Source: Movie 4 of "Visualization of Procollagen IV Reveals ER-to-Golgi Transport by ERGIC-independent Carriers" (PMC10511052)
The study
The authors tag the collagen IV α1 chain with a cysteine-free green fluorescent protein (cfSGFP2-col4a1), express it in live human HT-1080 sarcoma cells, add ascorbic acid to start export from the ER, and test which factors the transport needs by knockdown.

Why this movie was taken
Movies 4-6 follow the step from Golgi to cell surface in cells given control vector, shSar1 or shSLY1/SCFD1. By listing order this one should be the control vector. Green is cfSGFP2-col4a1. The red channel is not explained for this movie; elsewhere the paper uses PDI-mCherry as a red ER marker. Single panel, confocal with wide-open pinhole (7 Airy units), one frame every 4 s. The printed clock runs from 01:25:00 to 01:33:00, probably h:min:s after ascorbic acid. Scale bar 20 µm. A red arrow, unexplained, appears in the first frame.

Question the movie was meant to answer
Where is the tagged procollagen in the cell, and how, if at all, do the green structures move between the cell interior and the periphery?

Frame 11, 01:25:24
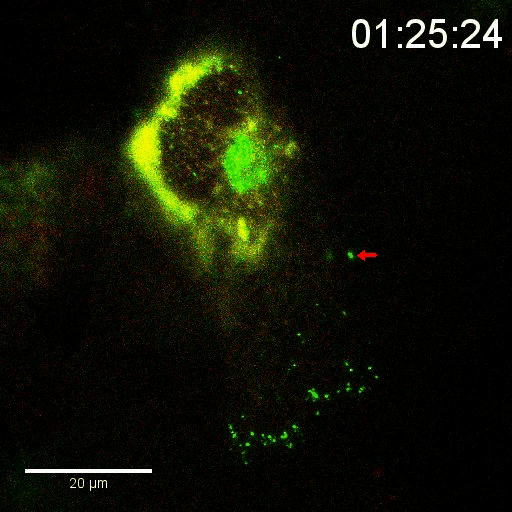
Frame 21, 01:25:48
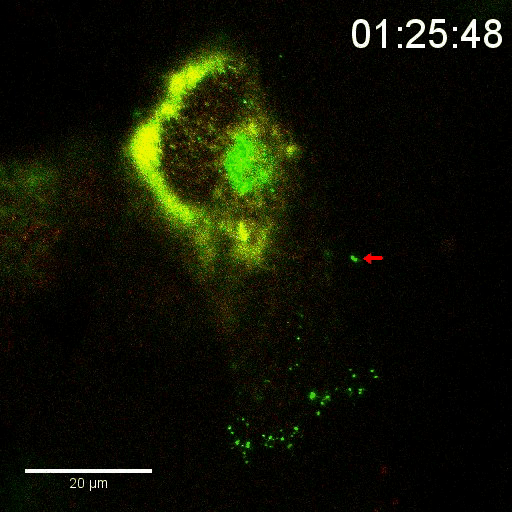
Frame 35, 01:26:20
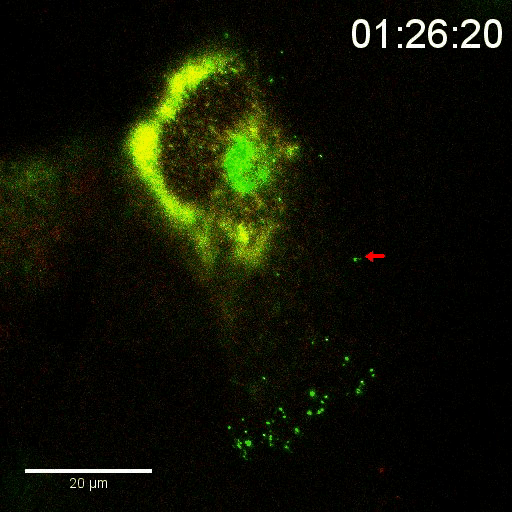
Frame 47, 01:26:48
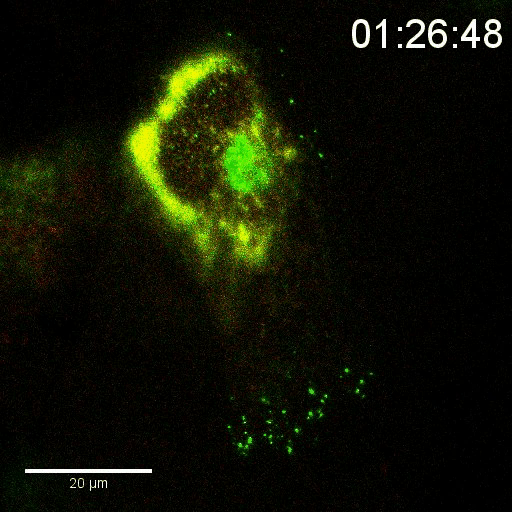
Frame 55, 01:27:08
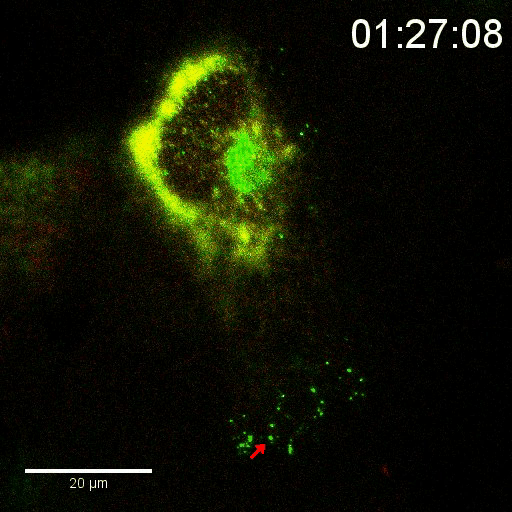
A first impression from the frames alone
A slow procollagen carrier turns into haze and is gone within about 8 s, a candidate single secretion event outside the main cluster. Frames: the carrier creeps for over a minute, is sharp at 01:26:20, is a spread-out haze of similar total signal 4 s later, and is absent by 01:26:28, while neighbours stay sharp. Inference: fast spread with conserved signal suits cargo leaving through a fusion pore. This implies that procollagen IV can leave as a diffusible packet, and that release is not confined to the tip. Two time points cannot exclude local defocus.

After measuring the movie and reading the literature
One collagen spot vanishes in two hazy steps
In one living cell, a green spot of tagged collagen IV is really two touching lobes that each turn into a brief faint cloud and vanish about 12 seconds apart, which fits release from the cell, although no marker shows that release happened.

What cannot be settled. Showing release needs a membrane marker, a surface-quenchable or pH-sensitive tag, a z-stack or fast TIRF. None exists for this movie. A test of the wider idea, that carriers tend to empty in pairs, came out against it: neighbouring spots do not disappear together more often than after shuffling in any of three movies (2 close pairs among 63 disappearances in Movie 4, 3.9 expected).

What is seen. The arrowed spot is one object with two touching lobes in frames 1-30. At frame 31 the upper lobe is lost: core signal falls by about 3400 units and the surrounding ring gains about 3200 for one acquisition. About 12 s later, at frame 37, the other lobe widens from about 0.22 µm to 0.42 by 0.77 µm with almost unchanged volume (2784 to 2511), and is absent in the next acquisition. So the first reader's observation holds, but it was the second of two steps. Repeated file frames were removed. A passing haze at that spot and time is unlikely, about 0.002. A third cloud occurs inside the peripheral cluster at frame 115; its neighbour is gone at 117 with no cloud.

What it means. Release is the best explanation, about 65% for step 2 and 50% for both steps. Conserved signal, a nearly fixed centre and a one-acquisition life favour it. Several measurements go the other way. Moving carriers nearby blur to the same width and signal. Total signal rises at step 1, so part of that haze is not from the lobe. Most disappearances show no cloud, none is convincing in the shSar1 and shSLY1 movies, and five places in the cluster go sharp-dim-sharp. At one image per 4 s many clouds would be missed, so their absence is weak evidence.

If step 2 is release, then release is not confined to the tip cluster, in one cell. Whether cargo leaves by full fusion, and as a freely diffusing packet, is untested.

Is it known? The authors' arrow stops at the haze frame and their text speaks of vesicles reaching the periphery "for exocytosis", so they probably marked it; the text read and Suppl. Fig. 6 do not describe the cloud or the two steps. Fourriere et al. report TIRF exocytosis of GFP-collagen X at hotspots and its diffusion away; sequential fusion at one site is known in beta cells. What is left is small: one doublet of procollagen IV with two successive clouds.

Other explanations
1. Local defocus or departure of each lobe (about 28%). For: moving carriers give hazes of the same size with conserved signal, and five sharp-dim-sharp cases exist in the cluster. Against: the moving hazes travel about 2-3 µm per acquisition, the event haze stays within about 0.5 µm, and no refocused spot is seen there.
2. An unrelated hazy carrier passing behind: under 5% for step 2 (chance about 0.002); more for step 1, where total signal rises.
3. Compression or repeated frames (under 3%): each haze is in its own acquisition.
4. Lysis or acid quenching (about 3%): not testable; widening with conserved signal argues against quenching.
5. Bleaching: does not explain widening and stepwise loss.

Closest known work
Nearest: PMC6605799 (opened), Fourriere 2019. Same: TIRF of exocytic events of GFP-tagged collagen X at hotspots near focal adhesions; released soluble ColX diffuses away. Differs: short-chain collagen X, HeLa, RUSH release. Left as new: only that long-chain procollagen IV gives such clouds, with two successive ones from one doublet.
PMC11795275 (opened in part): sequential fusion at one site in beta cells, tPA-GFP. Same: successive release at one site. Differs: regulated granules.
PMC10511052 (source, opened): exocytosis mentioned in general terms.
PMC11930776 (opened by keyword, a check, no match): procollagen X, ER-to-Golgi.
PMC3458846 (not opened, search opening only): Rab GTPases and procollagen in osteoblasts.

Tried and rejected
- Paired release as a rule: rejected. Close pairs of disappearances within 3 acquisitions: Movie 4, 2 among 63 disappearances (shuffled mean 3.93, p 0.92); Movie 5, 0 among 45 (0.99, p 1.0); Movie 6, 1 among 60 (1.62, p 0.80). The test is blind to lobes closer than 4 px and to moving spots.
- My earlier reading that frames 115/117 repeat the two-step pattern: narrowed. There is one cloud (115); at 117 the lower spot is gone and the area below it falls from 15.8 to 8.4, no new cloud.
- A cloud at every disappearance: rejected. Above the 99th percentile of persistent spots: 4/63, 3/45, 1/60 in Movies 4, 5, 6, several of them moving neighbours. The detector does pick up frames 37 and 115.
- Blink test for defocus: 5 candidates in Movie 4. Those listed for Movies 5 and 6 lie on the printed clock and are invalid.
- Cloud at the Movie 6 arrow end (f49): signal falls from 13.6 to 7.7.
- Global focus jump at f37: not seen; at f115 median LoG dips 22.6 to 16.0, then 20.5.
- A check for Movies 5 and 6 used the wrong clock corner; redone in a check.

